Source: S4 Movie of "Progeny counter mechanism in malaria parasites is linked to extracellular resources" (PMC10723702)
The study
The authors film single Plasmodium parasites living inside cultured human red blood cells by super-resolution (Airyscan) live microscopy. In these cells the parasite multiplies its nuclei within one shared cell before daughter cells (merozoites) are formed. They measure the timing, cell size, nuclear size and number of daughter cells, and ask what sets that number.

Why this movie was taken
To measure parasite cell volume and nuclear volume in the same living cell, in normal undiluted culture medium. The parasite is P. falciparum strain 3D7, carrying two episomal markers: free GFP in the cytosol (green) and mCherry with a nuclear localization signal (magenta); strong overlap looks white. Left panel: the two fluorescence channels. Right panel: the same channels over brightfield, which also shows red blood cells. Each frame is a maximum intensity projection of 20 slices 0.36 µm apart. One frame every 30 min for 17 h; clock printed as hours:minutes. Each panel is about 12 x 12 µm; scale bar 2 µm. The authors note that the fluorescence signal decreases over time.

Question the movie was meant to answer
How, if at all, do the parasite's cell size and the size, number and arrangement of its nuclear signal change over the recording?

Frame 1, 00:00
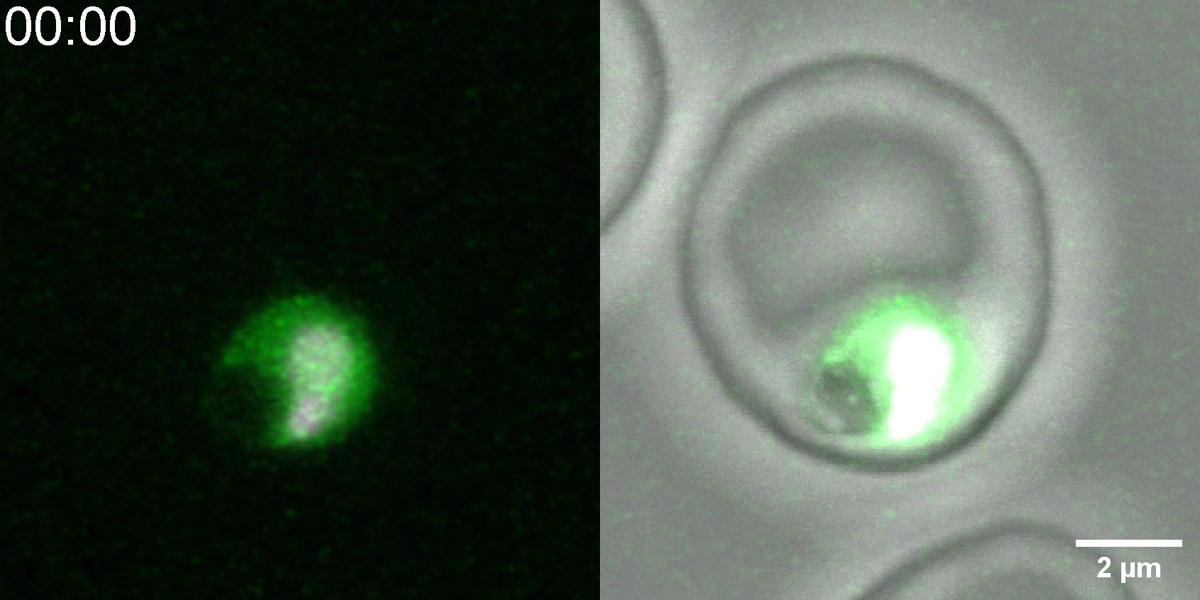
A single *P. falciparum* parasite lives inside a red blood cell, walled off in a parasitophorous vacuole, and feeds on the host's haemoglobin. It digests this in a food vacuole, where the released haem is crystallised into haemozoin. In schizogony, nuclei typically divide repeatedly and asynchronously, by closed mitosis, within one shared cytoplasm. Only later does the plasma membrane partition them into merozoites. Free GFP reports the extent of the cytosol and mCherry-NLS the nuclear compartment, so the movie can test whether the cell grows as its nuclei multiply and whether individual nuclei become smaller.

The parasite is now probably a late trophozoite or very early schizont. It is about 3 µm across in a red cell of about 7 µm, so much of the host is still unoccupied. The food vacuole excludes GFP, leaving a dark gap at one side that coincides with pigment in brightfield. Beside it, the nuclear signal forms one elongated body about 2.3 µm long, with a broad lobe and a smaller one. This could be a nucleus in division, two touching nuclei, or nuclei overlapping in the projection, so I would not count them yet. The signal's near-white appearance suggests GFP is also present in the nucleus, as expected for a small protein that can diffuse through nuclear pores.

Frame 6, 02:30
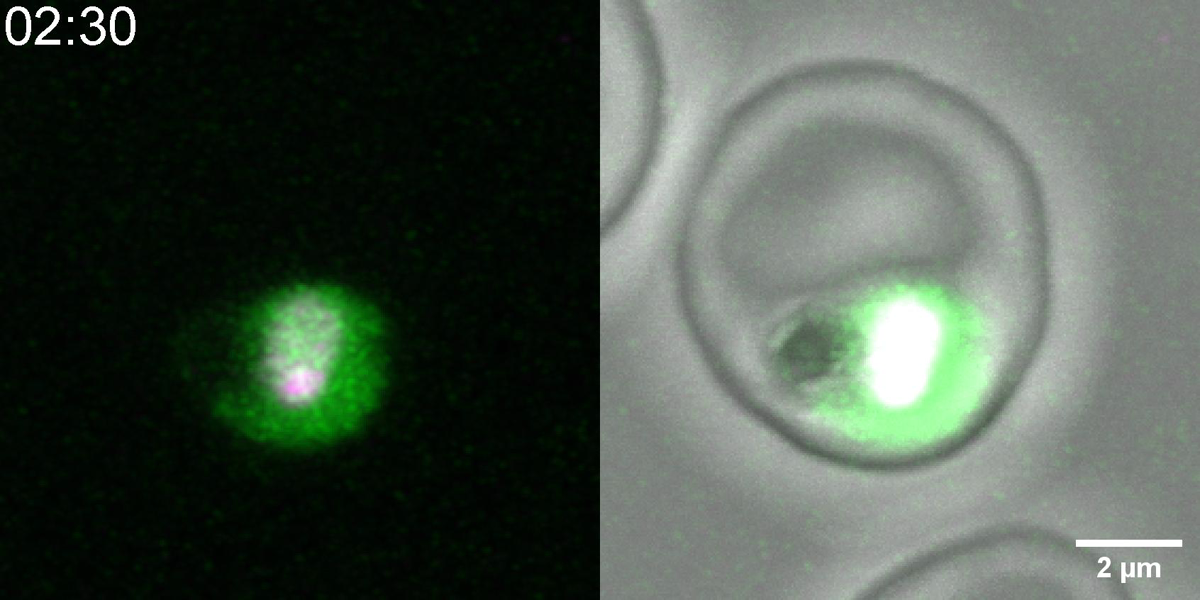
The parasite is growing steadily but has not increased its nuclear number in these two and a half hours. It may be replicating DNA before its first division, although mCherry-NLS cannot report DNA synthesis. The nuclear signal draws in from its elongated outline to a compact oval by 01:00, then appears elongated again at about 2.2 µm, without separating into distinct bodies. That makes the initial two-lobed shape more likely a single nucleus seen at different angles as the parasite turns, though two touching nuclei remain possible.

A patch richer in mCherry than GFP recurs within or beside this body, now at its lower end. It could be a nucleolar region holding the basic NLS fusion, a nuclear lobe, or a second small nucleus.

The food vacuole shifts around the nucleus, consistent with rotation or internal rearrangement. The GFP-filled cytosol nevertheless enlarges gradually, its projected area rising about 20%, from 7.3 to 8.8 µm², with both its length and its width increasing. Turning alone would tend to trade one dimension for the other, so growth is the likelier reading, though a projection cannot give volume.

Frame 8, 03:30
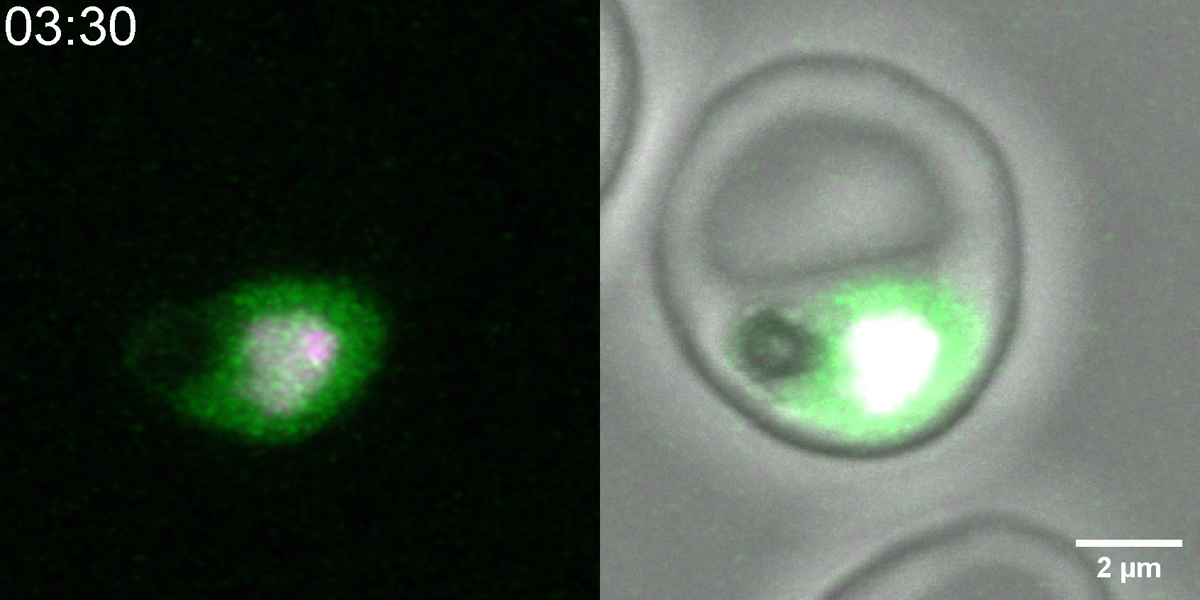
The parasite still has one continuous nuclear body, so no division is evident. It changes from an elongated outline to a more rounded-triangular one about 2 µm across, with no gap or neck forming, so reorientation remains the simplest explanation.

The mCherry-rich patch has moved from the nucleus's lower end to the side facing away from the food vacuole, where it appears at both 03:00 and 03:30. It stays single, about 0.6 µm wide and within the nuclear outline. This favours a subnuclear domain, probably the nucleolus, over a second small nucleus, though no nucleolar marker confirms it.

The food vacuole now lies farther out, its haemozoin compacted into a dark ring and enclosed by a thin GFP-containing rim of cytoplasm. Including this lobe, the parasite spans about 4.8 µm, up from roughly 4.2 µm, while its width is little changed. Growth may contribute, but bringing the vacuole into side view would also lengthen the projection.

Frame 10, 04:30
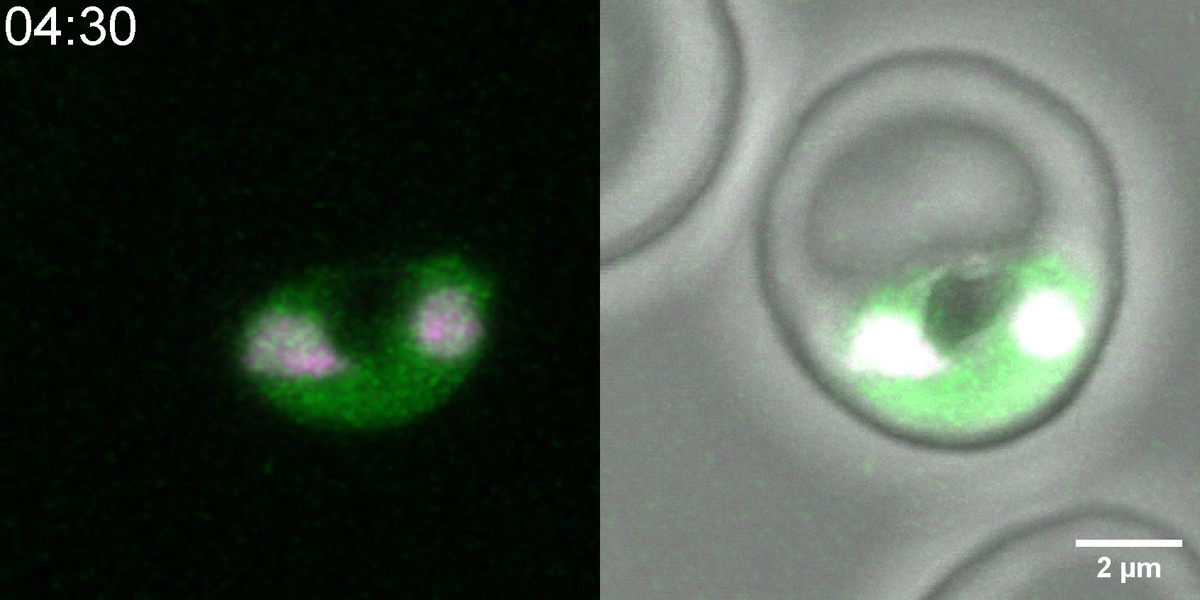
The parasite has very probably completed its first nuclear division, the start of the multinucleate stage. The nucleus is still one body at 04:00, but with an indented, lobed outline. By 04:30 two nuclear bodies lie about 3 µm apart with the food vacuole between them, too far apart to be touching lobes. Each is smaller than the earlier 2 µm nucleus: one is round, about 1.3 µm across, the other about 1.9 µm long and tapered. Two nuclei previously stacked in projection and now exposed by rotation cannot be wholly excluded.

In other *P. falciparum* work, a spindle separates the chromosomes inside an intact envelope (PMC9980825). The separation within one 30 min step fits that, although the spindle is unlabelled and the split itself fell between frames. mCherry-rich areas appear in both nuclei, perhaps reflecting nucleolar material inherited by each.

One GFP-filled cytoplasm still surrounds both nuclei, so there is no cytokinesis. The cell's projection enlarges as the nuclei part, its greatest span reaching about 5.4 µm. Part of that may be growth, but the food vacuole also moves from the end of the cell to between the nuclei, so a change of orientation probably contributes.

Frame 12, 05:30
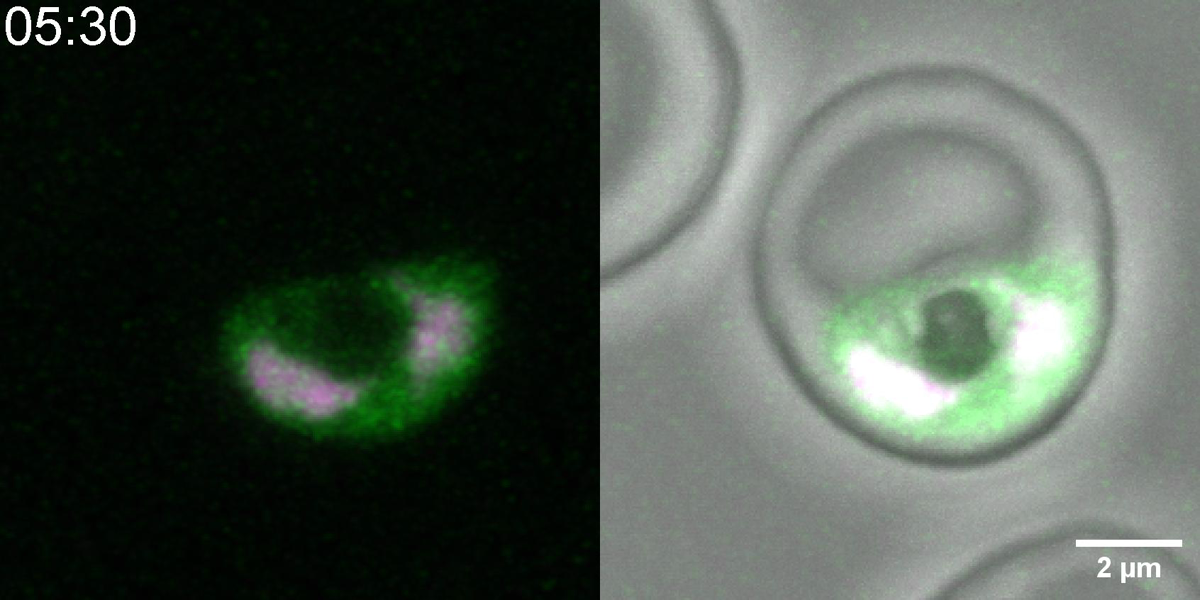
The parasite keeps two separate nuclei in one shared cytoplasm. They stay distinct at 05:00 and 05:30 while their positions around the food vacuole change, which strengthens the case for a completed first division over a chance view of one lobed nucleus.

Both nuclei are changing shape without yet splitting. One is compact beneath the food vacuole at 05:00, then stretches to about 2.3 µm by 1 µm along the vacuole's edge. The other goes from round to longer and more ragged, with a faint extension. They may be preparing for another division, with replicated DNA, but turning or moulding against the vacuole would look similar. An mCherry-rich patch sits at the first nucleus's vacuole-facing end at 05:00 and is less distinct by 05:30.

The GFP-filled cell now spans about 5.1 µm, slightly more than before, and the vacuole clearing looks wider. That suggests continued feeding and growth, though a projected outline cannot establish a volume increase. No cytoplasmic partition is visible.

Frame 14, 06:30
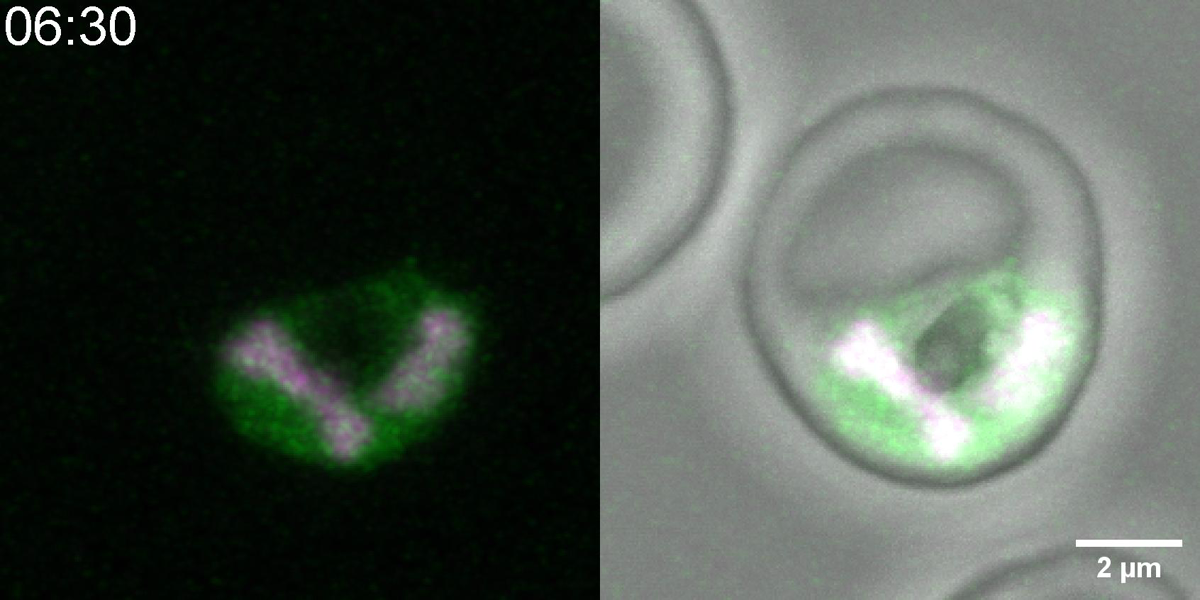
One of the two nuclei is now very probably in its own division, while the other has not visibly reached that stage. The nucleus beside the lower edge of the food vacuole lengthens from about 2.3 µm at 05:30 to roughly 2.8 µm at 06:00 and 3.5 µm at 06:30, when it becomes a dumbbell: two broad ends about 1 µm wide joined by a waist of about 0.7 µm. This steady stretching supports the earlier suggestion of a coming division over mere moulding against the vacuole, and fits an unlabelled spindle elongating inside an intact envelope. One spot in the waist is relatively mCherry-rich, perhaps from nucleolar material caught in the bridge.

The sister nucleus is also drawn out, to about 2.4 µm, but has no clear waist. It may be slightly behind, as expected if nuclei sharing a cytoplasm divide asynchronously, though its tilt could hide a neck.

The connected dumbbell still counts as one nucleus, so the total stays at two. The GFP-filled cell remains undivided and its projected area stays near 16 µm², so no clear growth accompanies this step.

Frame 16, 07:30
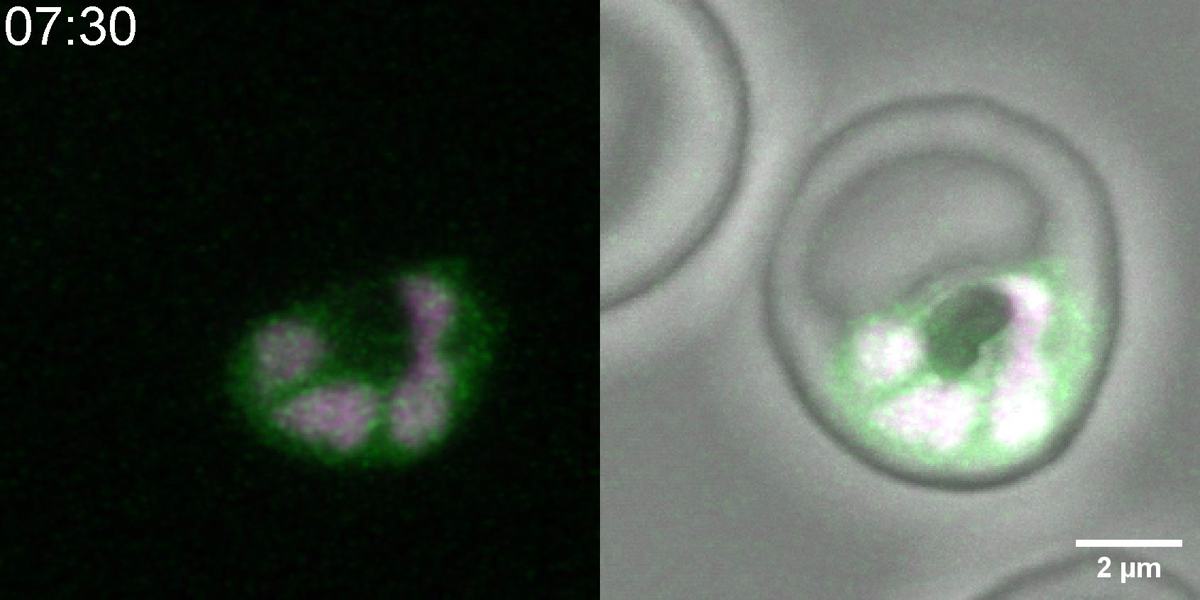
The parasite has completed its second nuclear division and is well into a third, bringing it to three nuclei. By 07:00 the dumbbell has lost its bridge, leaving two bodies separated by GFP-filled cytoplasm. They remain apart at 07:30, one round and about 1.3 µm across, the other about 1.9 by 1.2 µm. That difference could reflect tilt or unequal expansion after division.

The sister nucleus follows. It is lobed and indented at 07:00, then by 07:30 stretches along the food vacuole to about 3.2 µm, with a waist near 0.5 µm. It reaches the dumbbell stage about an hour after its sibling, now clear evidence that these nuclei divide asynchronously despite sharing a cytoplasm. In other work, live imaging and modelling explain such asynchrony by nuclei competing for a limited pool of replication proteins (PMC13408688); this movie cannot test that.

This second waist has no mCherry focus like the one at 06:30. Its mCherry is about as bright as in the two ends, and the higher mCherry share extends into the upper end, beside the food vacuole, where GFP is low. Enrichment in the bridge is therefore not shown to be a regular feature of late division.

The cell's projected area is only slightly larger than at 06:30 and shows no partition, so nuclear multiplication is outpacing any visible growth.

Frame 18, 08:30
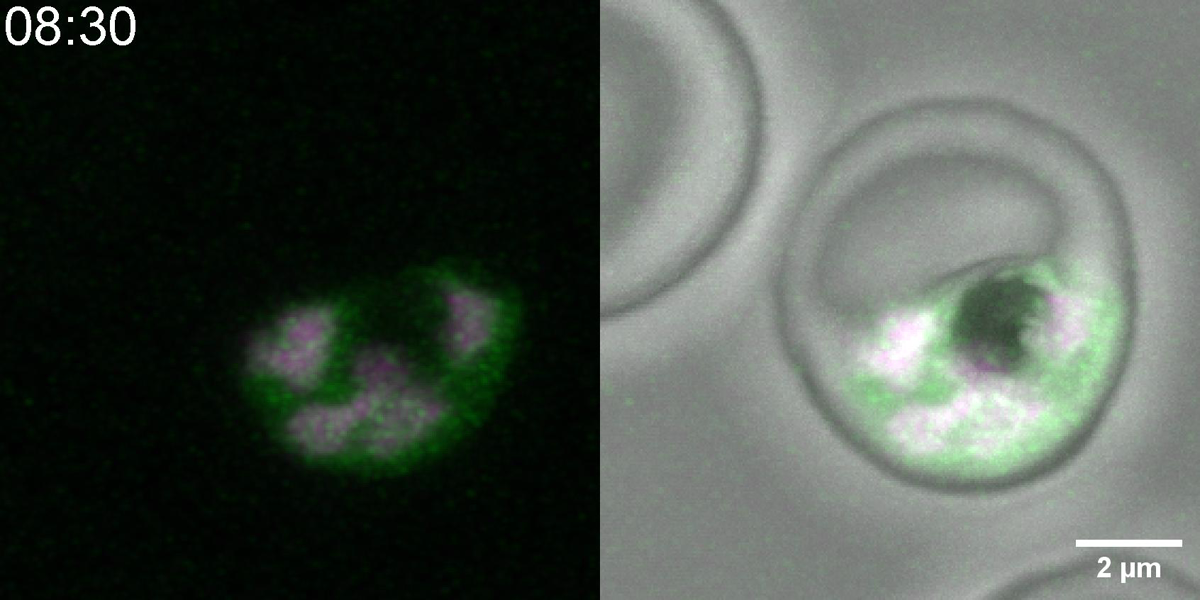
The parasite has completed its third nuclear division, bringing the count to four, perhaps five. By 08:00 the dumbbell's waist is gone, leaving one daughter beside the food vacuole and the other below it, with GFP-filled cytoplasm between them. The bridge broke within one 30 min step, roughly an hour after the sibling nucleus split, so the asynchrony persists through to separation.

The two lower nuclei then crowd together. They touch at 08:00 and form an irregular mass about 3 µm wide at 08:30. These nuclei come from different divisions, so this is probably close packing or overlap in projection rather than fusion. A further mCherry-rich body about 1 µm across appears above this mass, over the vacuole's lower edge. It carries far more mCherry than the vacuole itself, so it is probably nuclear: a lobe of one of the lower nuclei, or a fifth nucleus coming into view. Its low GFP is expected where the vacuole displaces cytosol. The nucleus on the other side of the vacuole is now bilobed, perhaps preparing to divide.

The haemozoin mass looks rounder and broader, perhaps through rotation. The cell enlarges only slowly, its projected area rising by less than a tenth between 07:30 and 08:30, without partition, so nuclei are being added much faster than cell size.

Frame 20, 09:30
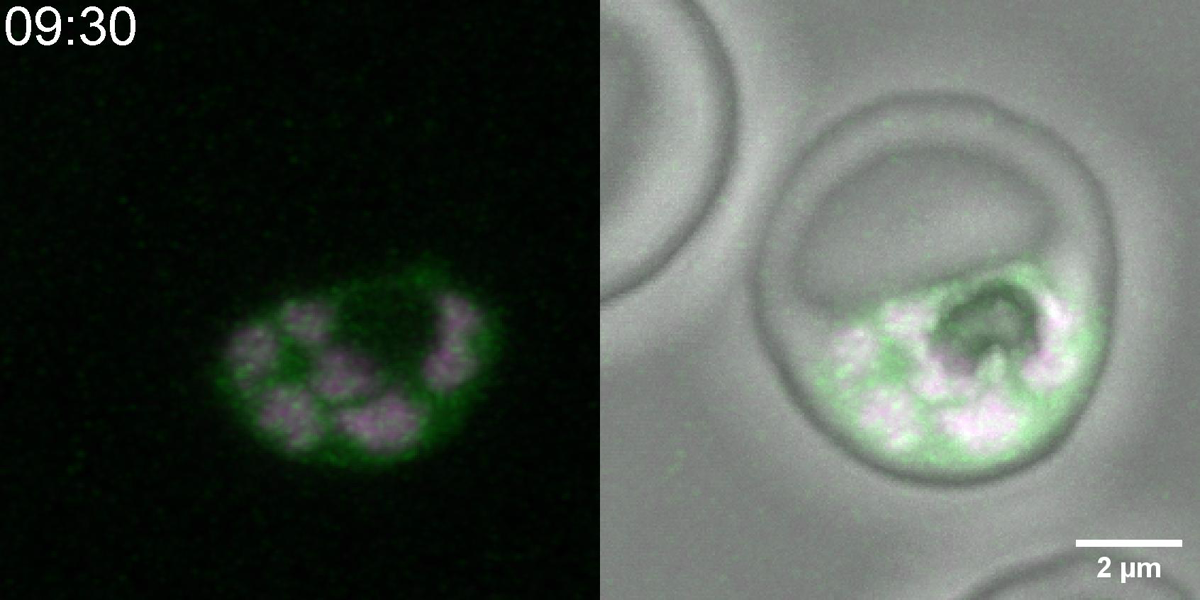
The parasite has entered another round of nuclear division, raising its count from four or five to at least six. At 09:00 the nuclear signal left of the food vacuole forms a two-lobed band about 2.5 µm long, while another nucleus near the vacuole's lower right is also drawn out. By 09:30 six nuclear bodies are set apart by GFP-filled cytoplasm. Most are about 1 µm across, smaller than the first daughters, so successive divisions appear to be making smaller nuclei. The bodies shift too much between frames to trace every lineage.

Two bodies remain larger: one beside the vacuole is bilobed and about 1.9 µm long, and the lowest is about 1.7 µm wide. They may be dividing or overlapping pairs, consistent with continued asynchrony. A distinct nuclear body now lies close to where the mCherry-rich body overlay the vacuole's edge at 08:30, as expected if that was nuclear.

The haemozoin mass changes from bar to ring, probably by turning. The cell's projected area stays near 18 µm², with no clear growth or partition.

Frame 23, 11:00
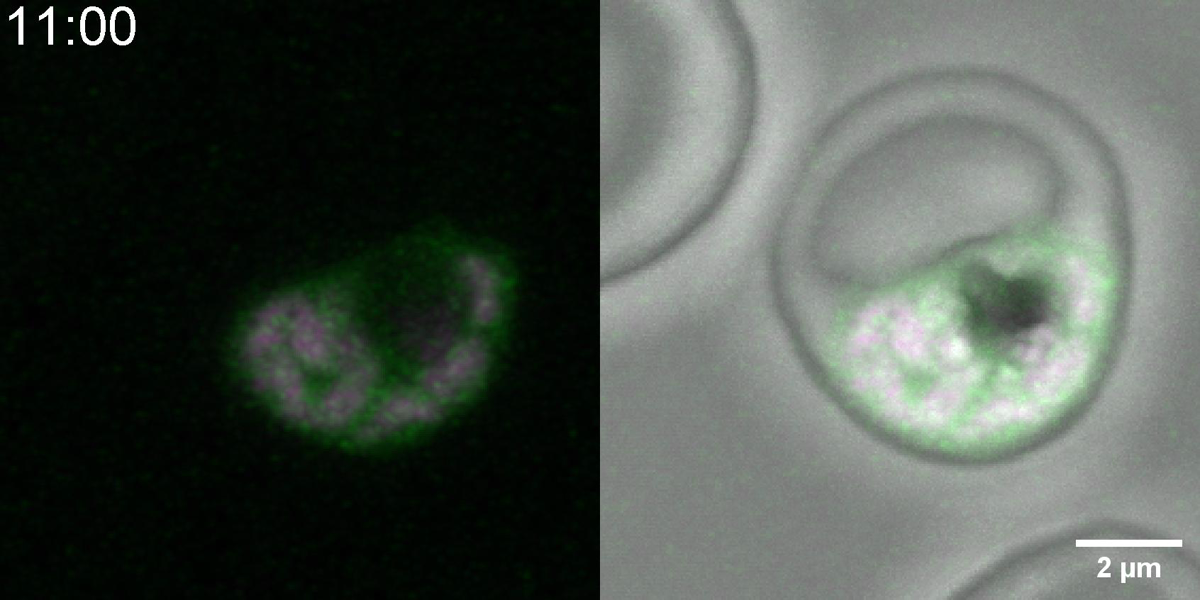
The parasite is still multiplying its nuclei in one shared cytoplasm, probably now with more than six, although crowding prevents an exact count. At 10:00 the nuclei overlap into a few masses. That looks like a drop in number but is most likely overlap in projection, because about six bodies are distinct again at 10:30, one of them bilobed beside the food vacuole. By 11:00 several small bodies, most about 1 µm or less, form a crowded ring on one side of the vacuole. Others form a drawn-out chain around its far side, perhaps including nuclei in division. Fading signal also blurs their borders.

A faint, diffuse mCherry haze lies over the haemozoin at 10:30 and 11:00, at about a quarter of the brightness of the nuclei. It could be mCherry persisting in the digestive vacuole, pigment autofluorescence, or out-of-focus light from nuclei above or below. It is much weaker than the nuclear bodies and should not be counted with them.

The cell keeps growing slowly, mainly between 10:30 and 11:00, its projected area rising to about 19 µm² from 18 at 09:30, with no sign of merozoite partition.

